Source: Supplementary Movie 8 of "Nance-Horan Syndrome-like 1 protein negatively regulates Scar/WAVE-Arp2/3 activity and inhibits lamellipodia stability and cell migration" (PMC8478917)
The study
The authors change the level of NHSL1, or mutate its binding sites for the Scar/WAVE complex (an activator of Arp2/3, which nucleates branched actin), in B16-F1 mouse melanoma cells and examine lamellipodia and cell migration.

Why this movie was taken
To measure retrograde flow of actin in the lamellipodium. Live cells on laminin express LifeAct-EGFP (green, labels F-actin), imaged by Airyscan confocal. Four conditions, one lamellipodium each: wild-type control (top left), NHSL1 knockout clone CRISPR 2 (bottom left), knockout re-expressing Myc-tagged wild-type NHSL1 (top right), knockout re-expressing the Scar/WAVE-binding mutant, SW Mut (bottom right). In each pair, left is the LifeAct image, with everything outside the segmented lamellipodium masked black; right is the flow map from particle image velocimetry: colours 0-3 µm/min, warmer is faster; arrows have equal length and show direction only. Clock in min:s, 00:00 to 04:33; the methods give 3.22 s per frame, the clock about 3 s. Scale bar 10 µm in the matching figure.

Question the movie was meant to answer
How do the speed and pattern of actin flow in the lamellipodium compare between the four conditions?

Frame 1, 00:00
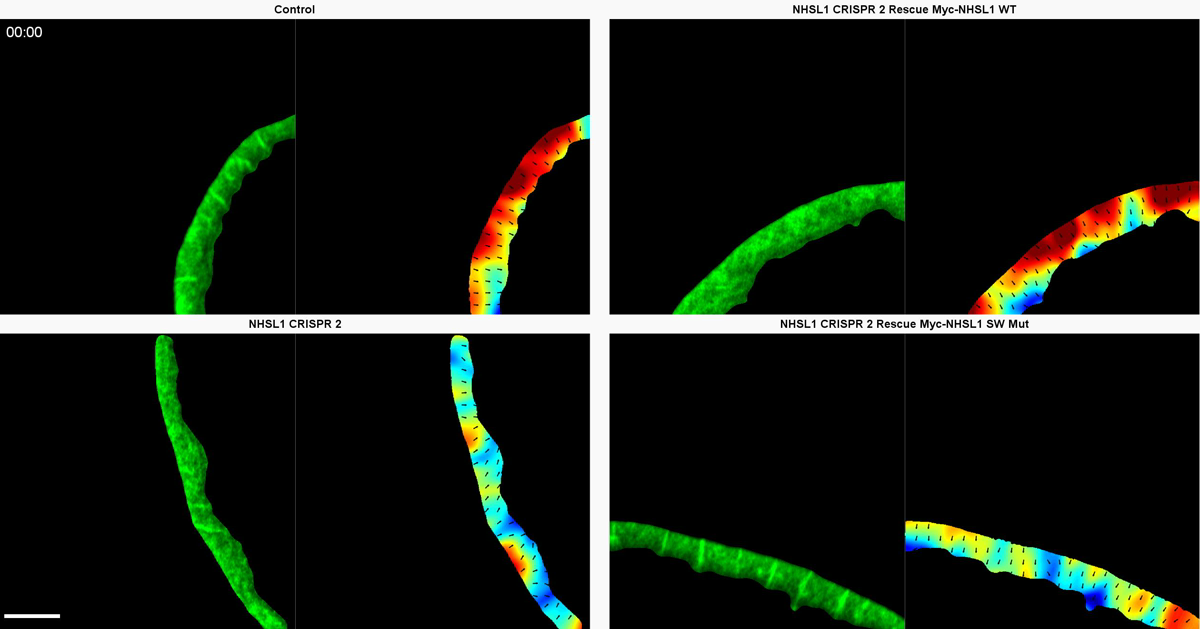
Each B16-F1 melanoma cell pushes a lamellipodium forward over laminin with a thin sheet of branched actin. From other work, Rac-activated Scar/WAVE at the leading membrane switches on Arp2/3, which nucleates new branches; filaments growing against the membrane drive it outward, while the resistance they meet pushes the network back toward the cell body, where it is disassembled. Adhesions can grip the network, so flow relative to the laminin reflects assembly minus protrusion, and slow flow alone need not mean slow polymerisation. The experiment asks whether NHSL1, through its Scar/WAVE-binding sites, sets this flow.

LifeAct shows a continuous F-actin band in all four cells, with brighter radial ribs, probably microspike bundles, clearest in the SW Mut cell. Flow points mostly rearward, roughly perpendicular to the edge. In the control and wild-type rescue, much of the front flows near 3 µm/min and slows toward the rear, as expected if the push originates at the membrane. The knockout network moves mostly at about 1–2 µm/min, with isolated faster patches, and the SW Mut cell is similarly slow apart from one fast end. This first map suggests that normal flow needs NHSL1 able to bind Scar/WAVE, but it is one moment in one cell per condition.

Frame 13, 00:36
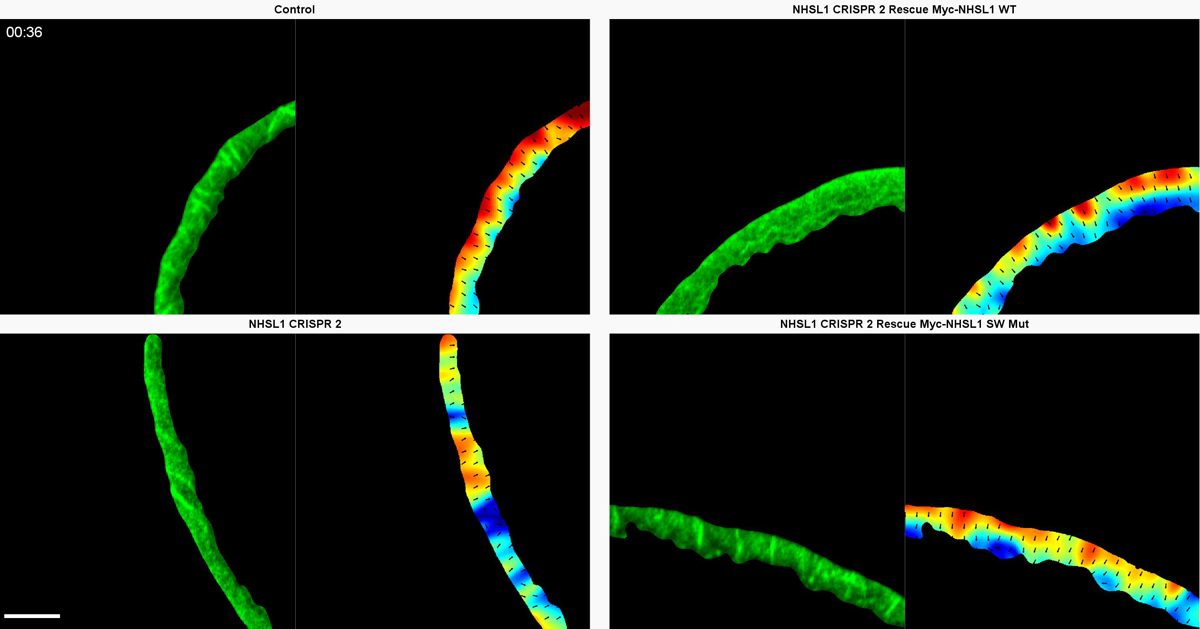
All four cells keep protruding, so actin assembly at each leading membrane outpaces the network's rearward slip. The SW Mut edge moves fastest, advancing about 3.3 µm against 2.1 in the control, 2.2 in the wild-type rescue and 1.9 in the knockout. Its early slow flow therefore does not mean slow assembly: protrusion plus slip at the front is at least as high as in the control, with more of it turned into advance. A firmer adhesion grip is one likely reason. The knockout, with slow flow and the smallest advance, does not show this compensation.

The control network still flows at about 2–3 µm/min along most of its front. In the wild-type rescue, fast flow shrinks within about 20 s to patches at the edge, while much of the rear slows to about 1 µm/min or less. Lower polymerisation, a firmer grip, or network piling up and disassembling at the rear could each explain this. The knockout remains patchy, with slow zones spanning the whole lamellipodium, probably reflecting uneven pushing or gripping along the edge.

The SW Mut network then speeds up too: from about 00:24 much of its front flows at 2–2.5 µm/min. My earlier suggestion that normal flow requires Scar/WAVE binding is therefore weakened; flow varies within one cell over tens of seconds, so time averages across cells are needed.

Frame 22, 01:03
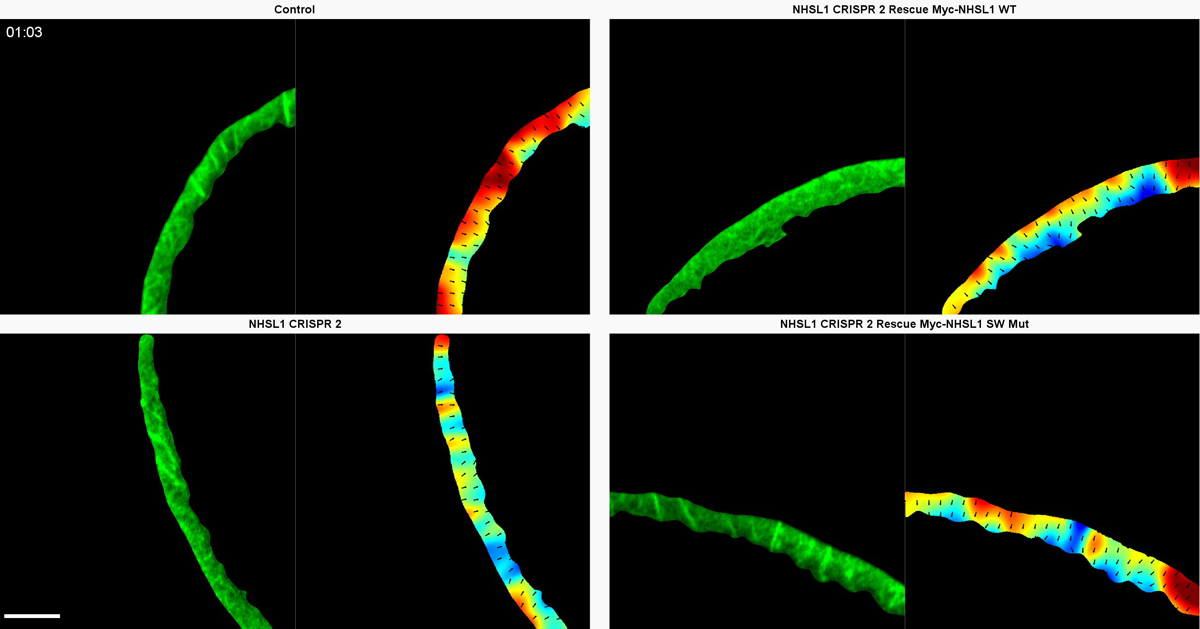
The SW Mut network does not hold its faster flow: by about 00:48 much of it slips back at only about 1–1.5 µm/min, yet its edge keeps advancing at roughly 5 µm/min, the fastest of the four. Flow then picks up locally, with a patch in mid-front from about 00:54 and one end reaching nearly 3 µm/min, while a slow zone persists between them. Such switching within 10–20 s is probably too local for a cell-wide change. Changes in Arp2/3-driven assembly, membrane load or adhesion grip could each cause it, and this cell's edge speed changes too little to choose between them.

The control is steadier, flowing at about 2–3 µm/min along most of its front, though a slower stretch appears by 01:03. The knockout stays mostly at 1–2 µm/min; its deepest slow zone fades while others remain. Its edge now falls behind, advancing about 1.2 µm while the control advances 1.9 and SW Mut 2.4, so its lost slip is not being turned into protrusion. In the wild-type rescue, fast flow comes to lie mainly at one end, where it spans the full depth of the band.

So far the control differs most in how continuous its fast flow is, while the wild-type rescue does not clearly outpace SW Mut.

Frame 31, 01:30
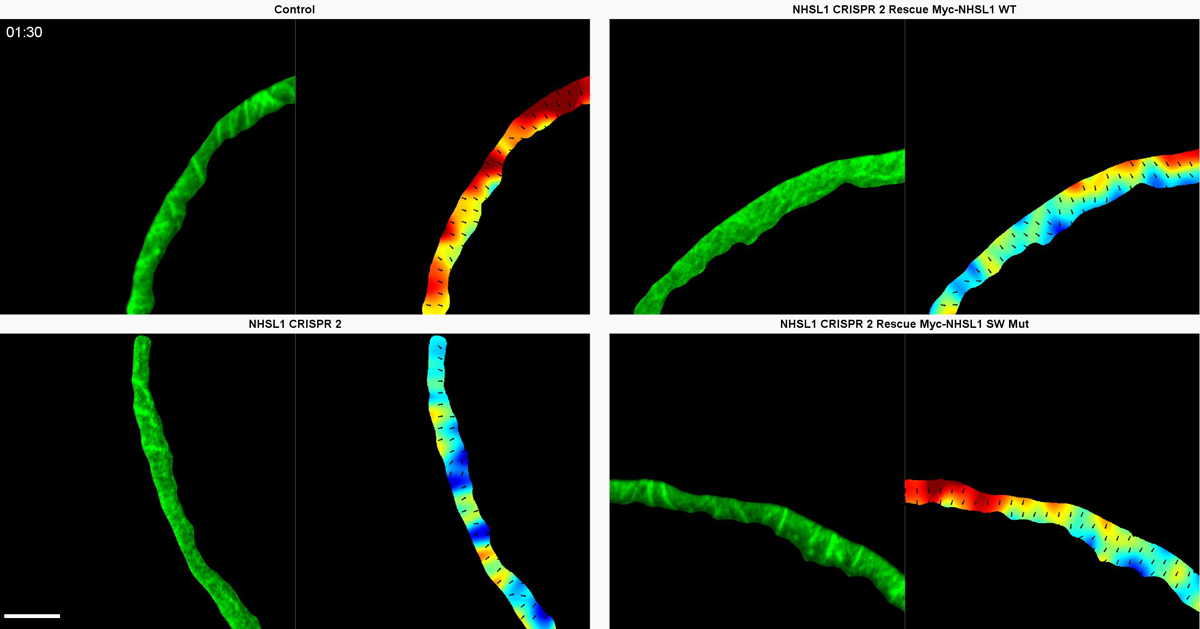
The knockout network has slowed further: the fast patch at one end fell below 1 µm/min by about 01:18 and only partly recovered, and deep slow zones re-formed mid-front. Its edge advanced only about 1.3 µm, both at that end and overall, against about 2.1 µm in the control, so the lost rearward slip was not converted into protrusion. Slow flow with modest advance means that the network extends more slowly from the membrane there, which adhesion grip alone would not explain.

The control regained fast flow in its slower stretch by 01:12 and mostly still runs at 2–3 µm/min. Its edge lags in a shallow indentation where flow stays high, as expected if more of the local assembly is lost to slip.

In the SW Mut cell, one end slowed from about 3 to about 1.5 µm/min while the opposite end sped up to about 3 by 01:30; the whole edge still advanced most, about 2.4 µm. The wild-type rescue keeps its fast flow as a strip along the leading edge near one end, while its other end drops to about 1 µm/min. Both rescues therefore remain more variable than the control.

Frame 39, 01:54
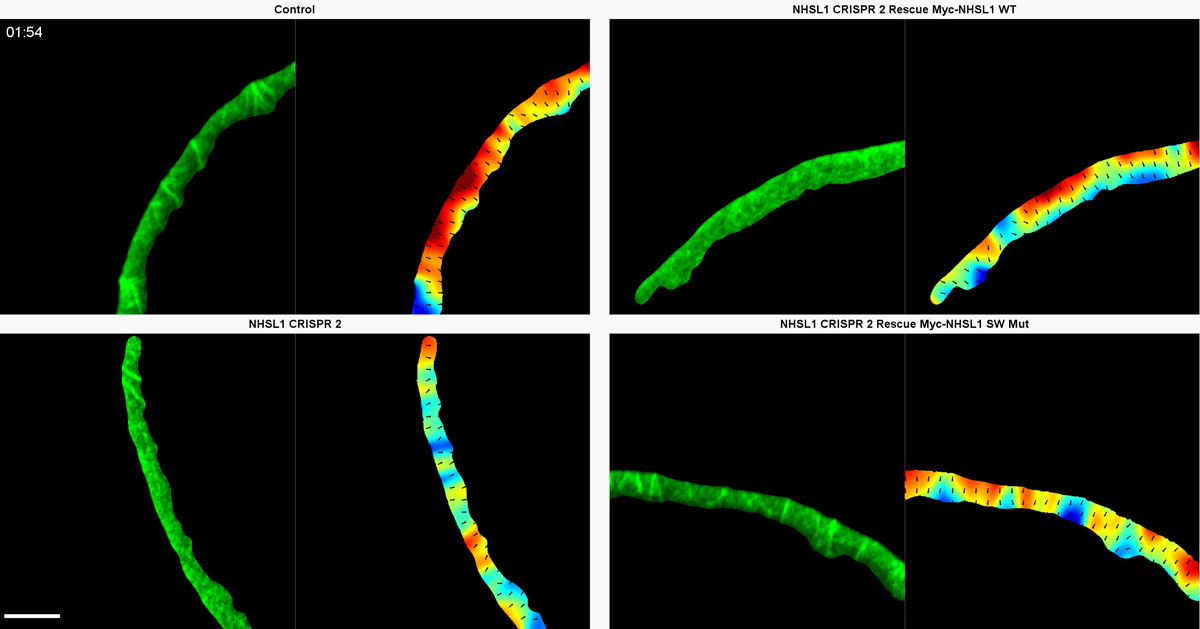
Fast actin flow redistributes along each front, and the control is no longer an exception. Its upper end slows from about 3 to 2 µm/min as radial F-actin ribs grow clearer there, its mid-front speeds up to about 3, and its lower end falls below 1 by 01:54 while that edge still advances 1–2 µm. A firmer adhesion grip could explain slow slip with continued protrusion, though flow estimates near a cut end are less reliable. This weakens my view of the control as having uniquely continuous flow.

In the wild-type rescue, the fast strip along the membrane extends to mid-front over a slow rear, so the network probably compacts or disassembles as it moves back. The SW Mut network instead breaks its fast stretch into patches; one slow zone spans the full band from about 01:39, resembling those of the knockout, while its far end quickens. The knockout recovers at its upper end, to about 2.5 µm/min after a dip, but remains slowest overall.

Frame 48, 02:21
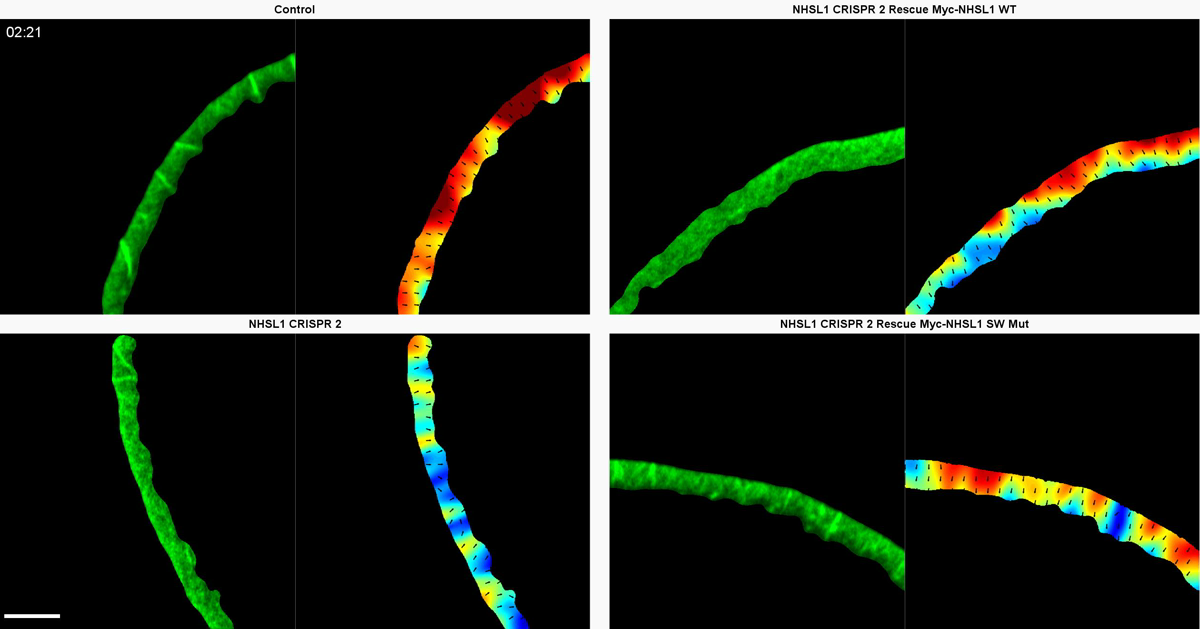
The control network regains almost continuous fast flow: its upper end climbs back to about 3 µm/min by 02:06, and its slow lower end recovers to about 2–2.5 by 02:18, so that stall was transient.

The knockout network goes the other way. From about 02:06 much of its lower half falls to about 1 µm/min or less, yet its edge still advances about 1.5 µm, only slightly less than the control's 1.8. Slightly less protrusion with much less slip again means that the network extends more slowly from the membrane, rather than being gripped and pushed forward instead.

The SW Mut cell again switches locally. One end flows at about 3 µm/min through its full depth until about 02:12, then shrinks beside a nearly stalled zone lying at a bright radial rib. That bundle may be gripped by adhesion, or its smooth shaft may hide lengthwise slip from the velocimetry; control ribs sit in faster flow. In the wild-type rescue, a brief fast burst at the lower end fades, while the fast strip along the membrane persists over a slow rear.

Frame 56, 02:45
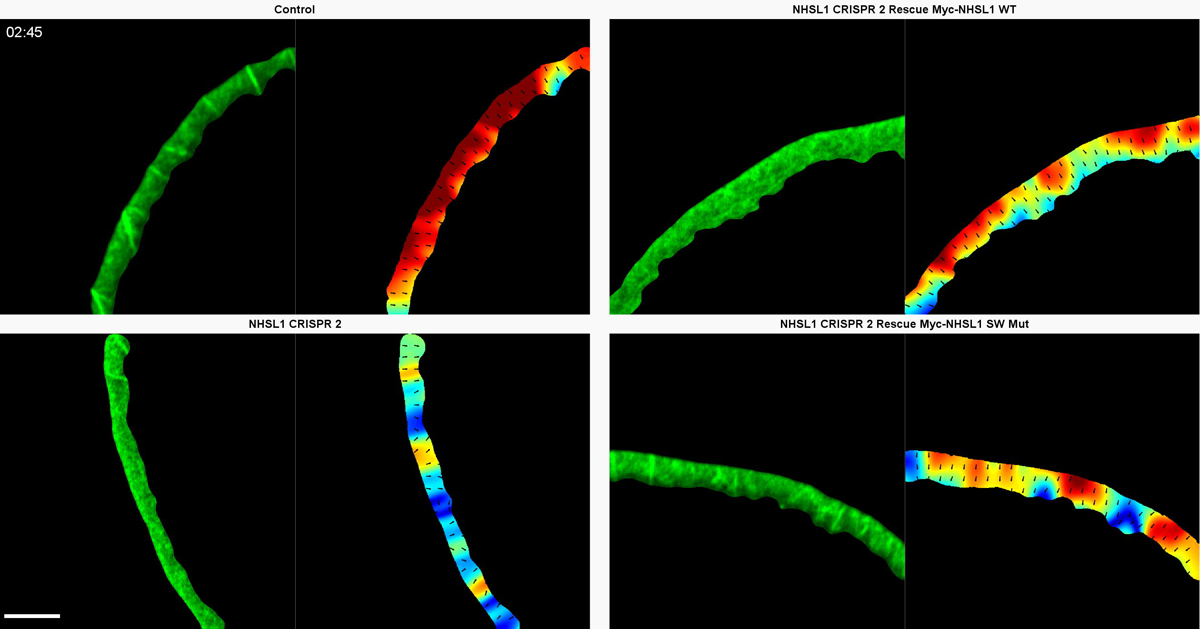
The control network reaches its fastest, most uniform flow so far: by 02:42 nearly the whole front slips back at about 3 µm/min, the top of the map's scale, while its edge still advances about 1.5 µm. Sustaining both implies fast actin assembly along the membrane. A slow spot opens beside its upper radial rib, so control ribs do not all sit in faster flow.

The knockout's lower half recovers briefly to about 1.5–2 µm/min around 02:30–02:36, then slow zones return along its length. Its edge advances about 1.3 µm, nearly as far as the control's, again pointing to slower network extension rather than slip traded for protrusion.

In the wild-type rescue, fast flow shifts along the membrane: the lower front rises to nearly 3 µm/min as the upper strip breaks into patches, and its edge quickens to nearly 5 µm/min. Much of the SW Mut front also runs near 3 until about 02:36, then slows to about 2, and one end stalls below 1, while mid-front climbs back to about 3. Its stalled zone persists and is deepest toward the rear, so regained assembly or a loosening grip near the membrane are both possible.

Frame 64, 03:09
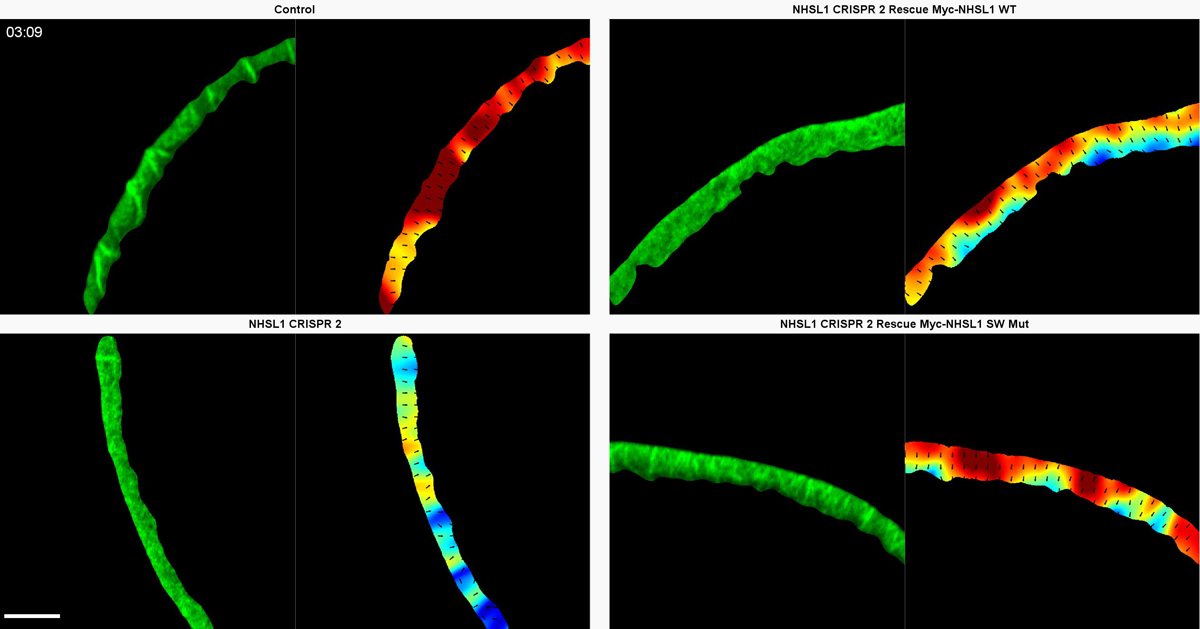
The SW Mut network speeds up along most of its front, so impaired Scar/WAVE binding does not prevent control-like flow in this cell. Its stalled end rises from below 1 to nearly 3 µm/min by about 02:57, mid-front stays near 3 through much of its depth, and its stalled zone shrinks rearward and largely disappears. A loosening grip or renewed assembly could explain this; because the edge also advances 1–2 µm, a simple trade of protrusion for slip seems less likely.

The wild-type rescue briefly joins its fast patches into an almost continuous strip along the membrane around 03:00–03:06, over a slow rear, strengthening the case for a push originating at the edge. In the control, the slow spot by the upper rib disappears within 10 s, so that rib is not a lasting anchor; its lower end dips, then recovers.

The knockout's upper end swings between below 1 and about 2.5 µm/min, but its lower half stays slow while still protruding, leaving it slowest overall.

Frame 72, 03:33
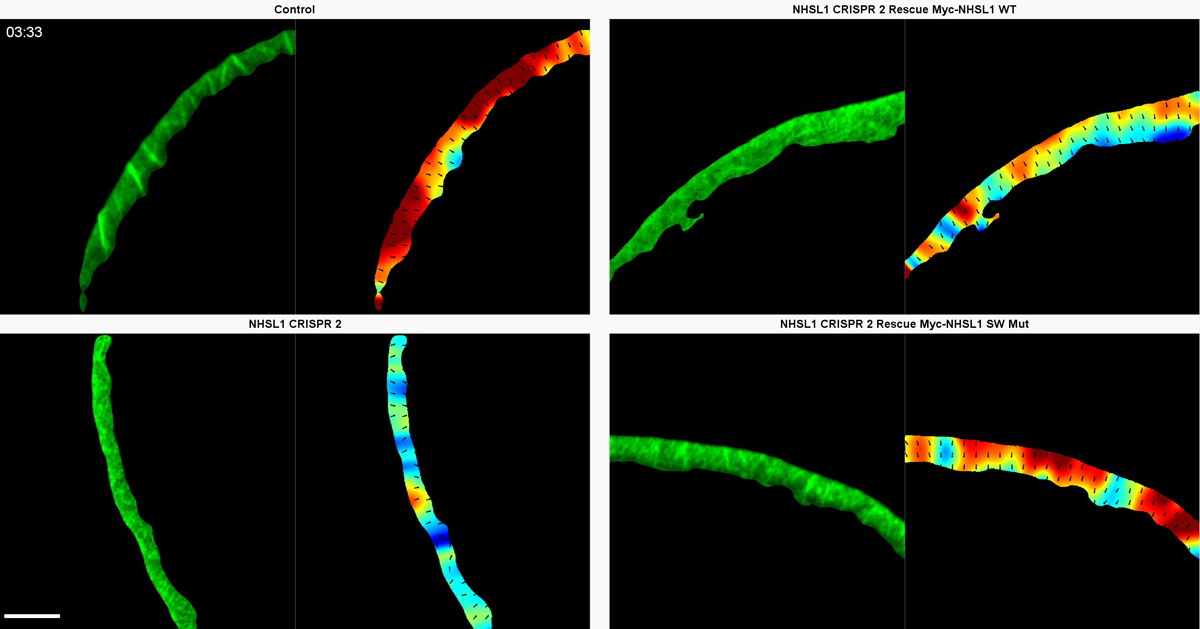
The wild-type rescue loses fast flow in its lower half, and its lamellipodial band narrows at the lower end. Between 03:12 and 03:21 a stall below 1 µm/min spreads through the rear of the lower half and the strip along the membrane weakens there, while the upper front keeps about 2–2.5. The edge meanwhile advances about 2.1 µm, roughly 5 µm/min and the fastest of the four, so protrusion plus slip hardly changes; a firmer grip on the network could explain this better than failing assembly. The rear margin then turns ragged and retreats. The stalled network probably disassembles there, though its F-actin may simply have dimmed below the segmentation limit. The alternating fast and slow patches left in the thin remnant are less reliable estimates.

The SW Mut network peaks near 3 µm/min along most of its front around 03:18, then breaks up again: by 03:33 two zones near 1 µm/min span the band. The rest of its front stays at about 2–3, so this cell still flows faster than in its first two minutes.

The control's lower end climbs to about 3 while its mid-front slows, most at the rear. The knockout's lower end recovers slightly, but its upper half loses speed, leaving most of its network near 1 µm/min, still the slowest.

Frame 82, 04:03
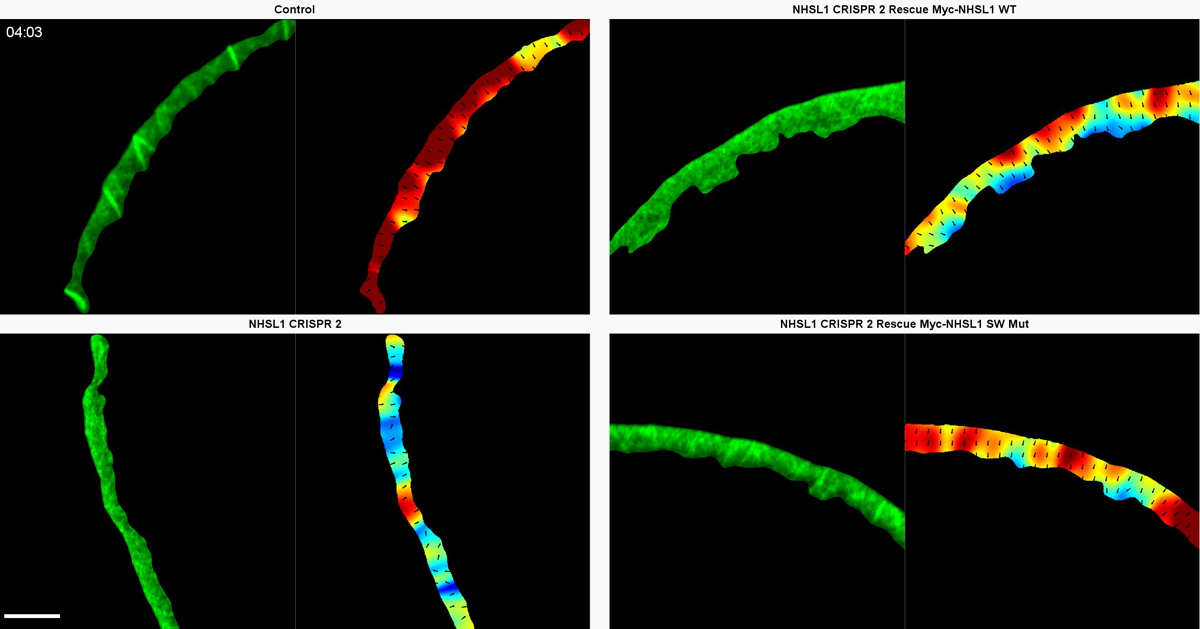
The wild-type rescue re-establishes its push from the membrane: after its lower half evens out near 1.5–2 µm/min by about 03:39, fast patches approaching 3 return along the edge from 03:48, while broad lobes near or below 1 reappear behind them. These lobes widen the band again as the edge advances about 2.3 µm. Because the rear margin changes shape within seconds, I now think its earlier retreat owed more to dim F-actin crossing the segmentation limit than to lasting network loss.

The SW Mut network clears its slow zone near one end by 04:03, and the other shrinks to a lobe at the rear, where the network may be compacting. Most of its front again runs at 2–3 µm/min.

The control's mid-front and lower end reach about 3, despite a brief lower-end dip near 03:48, and the edge still advances. The knockout's lower half stalls below 1 around 03:39–03:42, then recovers only patchily, with one fast mid-front spot. At its upper end flow drops below 1 from about 03:39 to 03:51 and the band thins to a neck; this stretch advances only about 0.5–1 µm while the rest of the front gains nearly 2. Slow slip and slow protrusion there together suggest that local assembly is failing, which a firmer grip would not produce.

